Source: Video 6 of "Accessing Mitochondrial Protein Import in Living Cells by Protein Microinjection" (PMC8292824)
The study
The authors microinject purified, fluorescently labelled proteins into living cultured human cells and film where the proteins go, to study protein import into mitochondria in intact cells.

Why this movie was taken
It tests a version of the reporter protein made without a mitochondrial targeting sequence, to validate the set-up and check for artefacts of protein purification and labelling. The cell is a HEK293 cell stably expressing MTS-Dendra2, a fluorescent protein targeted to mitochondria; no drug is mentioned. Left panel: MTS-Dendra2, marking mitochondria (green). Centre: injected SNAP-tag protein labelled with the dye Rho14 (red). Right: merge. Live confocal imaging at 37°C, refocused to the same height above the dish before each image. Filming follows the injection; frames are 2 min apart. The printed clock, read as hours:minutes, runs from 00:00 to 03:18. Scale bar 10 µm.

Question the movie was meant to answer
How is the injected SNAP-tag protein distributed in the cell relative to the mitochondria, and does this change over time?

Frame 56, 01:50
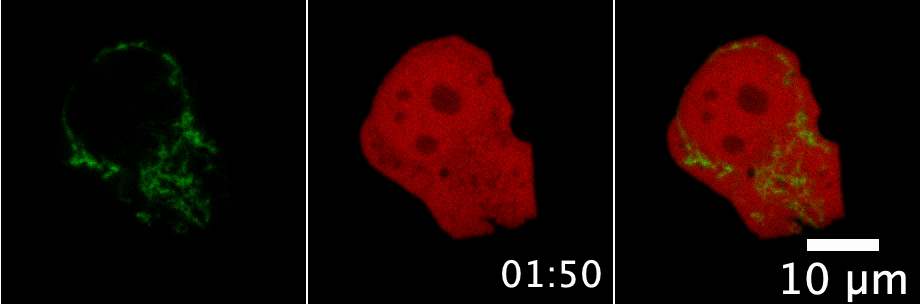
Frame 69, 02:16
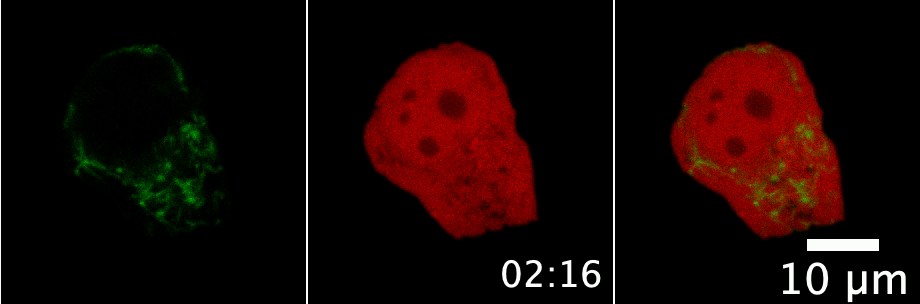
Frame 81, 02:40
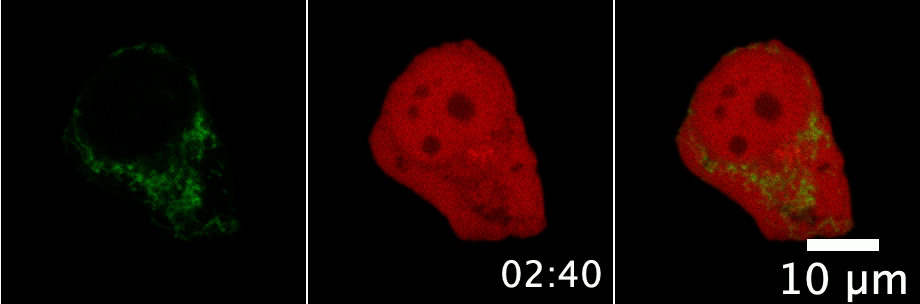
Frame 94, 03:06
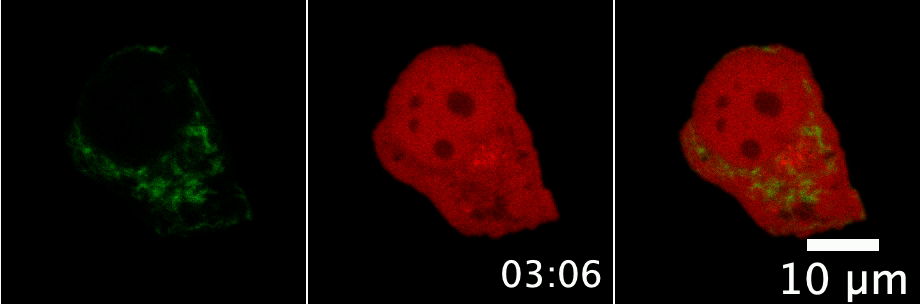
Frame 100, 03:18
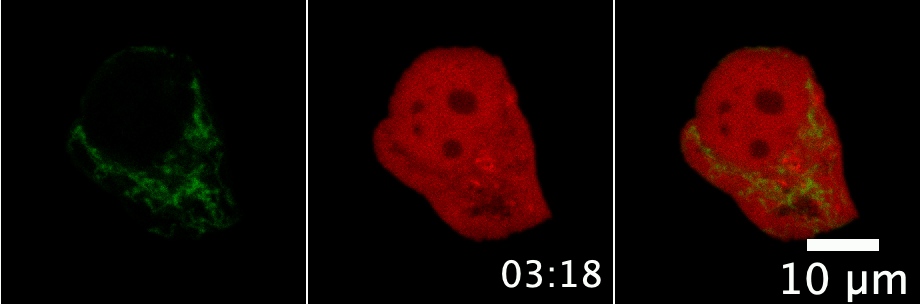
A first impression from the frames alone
Untargeted SNAP-tag or its dye gathers after about two hours into a mobile juxtanuclear punctate pool that is not mitochondrial. Seen: specks flicker from about 01:56, persist from 02:12, form a cluster by 02:20, become streaks at 02:44 and compact spots at about 02:52, and are brightest at 03:18. They sit in a Dendra2-poor pocket and do not trace mitochondrial threads. Known: juxtanuclear pools are typical of lysosomes, recycling endosomes, Golgi and aggresomes. Inference: the delay and growth suggest slow sequestration, by autophagy or chaperone-mediated uptake into lysosomes, aggregation, or freed dye accumulating in acidic organelles. Labelled protein leaked from the needle and endocytosed is another route. This matters for the control because late puncta in import experiments could be mistaken for import intermediates.

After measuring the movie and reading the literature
Injected control protein clusters beside nucleus after two hours
In the one cell filmed, a fluorescent protein with no mitochondrial address stays evenly spread for about two hours after injection and then a small part of its red signal gathers in a shifting cluster next to the nucleus that does not follow mitochondria; what the cluster is was not tested.

This rests on one cell (1 of 1 filmed past two hours), and the test that would name the cluster, an organelle marker, was never made. Cause and identity are therefore inference. 

What is seen: for about two hours the SNAP-tag protein without a targeting sequence fills cytosol and nucleus evenly, with mitochondria as shadows. Specks appear beside the nucleus at about frames 58-62, cluster by 70-78, and form a convoluted bright patch from frame 82 that keeps changing shape. Measured against nucleoplasm, which holds no large organelles, no pixel in the perinuclear window exceeds 1.25 times in frames 1-70. At least 8 pixels do in 16 of 19 frames from 82 to 100, and none in the nucleus in any bin. Exclusion of organelles cannot give more than full cytosolic brightness, so the signal is concentrated or bound there. 

Several measurements limit this. The patch peaks near frame 87 and then dims; it is not brightest at the end. Neighbouring cytoplasm brightens too and nucleolar contrast drifts, so some change of focal plane or cell shape is possible, and no sharpness measure was obtained. Inside the patch, red and Dendra2 do not correlate (-0.04), but the patch is not clearly mitochondria-poor: green is at the 40th percentile of shifted masks, and a coarse score gave above-chance overlap in two of four sampled frames. 'Does not follow mitochondria' stands; 'sits in a mitochondria-poor pocket' does not. 

The favoured account, at about even odds, is slow disposal: protein or dye-bearing fragments entering lysosomes or autophagic bodies. Dots seen by eye in the CCCP movie over the same period, which the authors attribute to aggregates in lysosomes and proteasomes, and lysosomal accumulation of labelled cytosolic Halo-mGFP by bulk autophagy, point that way. Against it, labelled SNAP-LC3B yielded no lasting free SNAP in that same study, and the ribbon-like shape also suits the Golgi. Aggregation, endocytosed leakage and focus remain open. 

The paper states no change over 90 minutes and illustrates this cell to 60 minutes; the late patch falls outside both and does not contradict them. Figure 5 was read by caption only. The patch appears without CCCP or a targeting sequence in this cell, but only one other movie of five was long enough to compare, and it showed scattered dots, not this patch. What is left as new is narrow: a late juxtanuclear patch in one drug-free control cell. It is a caution for imaging beyond two hours, and probably an ordinary fate of foreign protein. LAMP1 or Golgi co-imaging with bafilomycin, a dye-only injection and more cells would decide.

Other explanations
All untested with markers.
1) Golgi or recycling-endosome labelling by freed or degraded Rho14 conjugate (about 18%). For: compact convoluted juxtanuclear patch, frames 82-97. Against: unbound dye was filtered out; absent for the first 2 h.
2) Aggregation or aggresome (about 13%). For: juxtanuclear site; protein stored up to 2 weeks. Against: spun at 20000 g before injection; changing shape rather than one compact body.
3) A structure entering the focal plane as the cell changes shape (about 10%). For: single plane; notch disappears at about the same time; ring/nucleoplasm rises 0.84 to 0.97; nucleolar contrast drifts 0.57 to 0.51. Against: nuclear intensity stable from frame 51, autofocus to the glass, nothing above 1.25x in the window in 70 frames. My attempted edge-sharpness focus measure returned no output.
4) Needle leak and endocytosis (about 5%). For: delay. Against: no extracellular red seen in viewed frames; neighbours not in view.
5) Mitochondrial import or bleed-through (about 4%). For: overlap score 0.46-0.60 in two frames. Against: pixel correlation -0.04 in the pool. Caveat: the positive control (+0.57 to +0.74 in import movies) is a whole-cell version of the test, and the same version also gives +0.28 to +0.48 in the CCCP movie where import is largely blocked, so it is not fully specific.
6) Noise, scaling or compression: not supported; the nuclear control gives 0 px.

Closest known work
Nearest: PMC9385206 (opened). Labelled Halo-mGFP in the cytosol gradually accumulates in lysosomes through starvation-induced bulk autophagy, absent in FIP200 knockout. Same: dye-labelled, untargeted self-labelling protein going from diffuse to puncta. Differs: expressed Halo, starvation, lysosome markers; labelled SNAP-LC3B gave no free SNAP.
PMC8292824 (source, opened): same dye and tag, off-mitochondrial dots in the CCCP movie. Differs: targeted protein, uncoupler, scattered dots.
PMC3280339 (opened): TMR-labelled GAPDH-HaloTag, uniform at first, in LAMP2-positive dots at 21 h, attributed to chaperone-mediated autophagy. Differs: CMA substrate and slower sampling.
Left as new: only that microinjected SNAP-Rho14 without MTS and without drug forms one juxtanuclear patch after about 2 h, in 1 cell. Seven searches, titles and openings only, returned no report of this.

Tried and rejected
The first spot counter scored frames 1-10 highly, up to 1221 px at frame 4, probably the edge of the bright nucleus against a local median; not proven, so replaced by the nucleoplasm ratio, which gives 0 there. A check (focus measure) returned no output. A check placed its region on the cell edge; its region trace was discarded, its nucleolar contrast kept as evidence for possible focus drift. The fixed 42-px region of a check is too small for a moving pool (frame-to-frame correlation -0.24 to 0.89), so window maximum and area were used. Window and threshold were chosen after seeing the pool. Video 7 automated counts (25-40, already 28 at frame 1) include nuclear borders and mitochondrial rims and do not independently demonstrate new dots; the growth there is judged by eye. The dark patch in the lower lobe was not pursued.

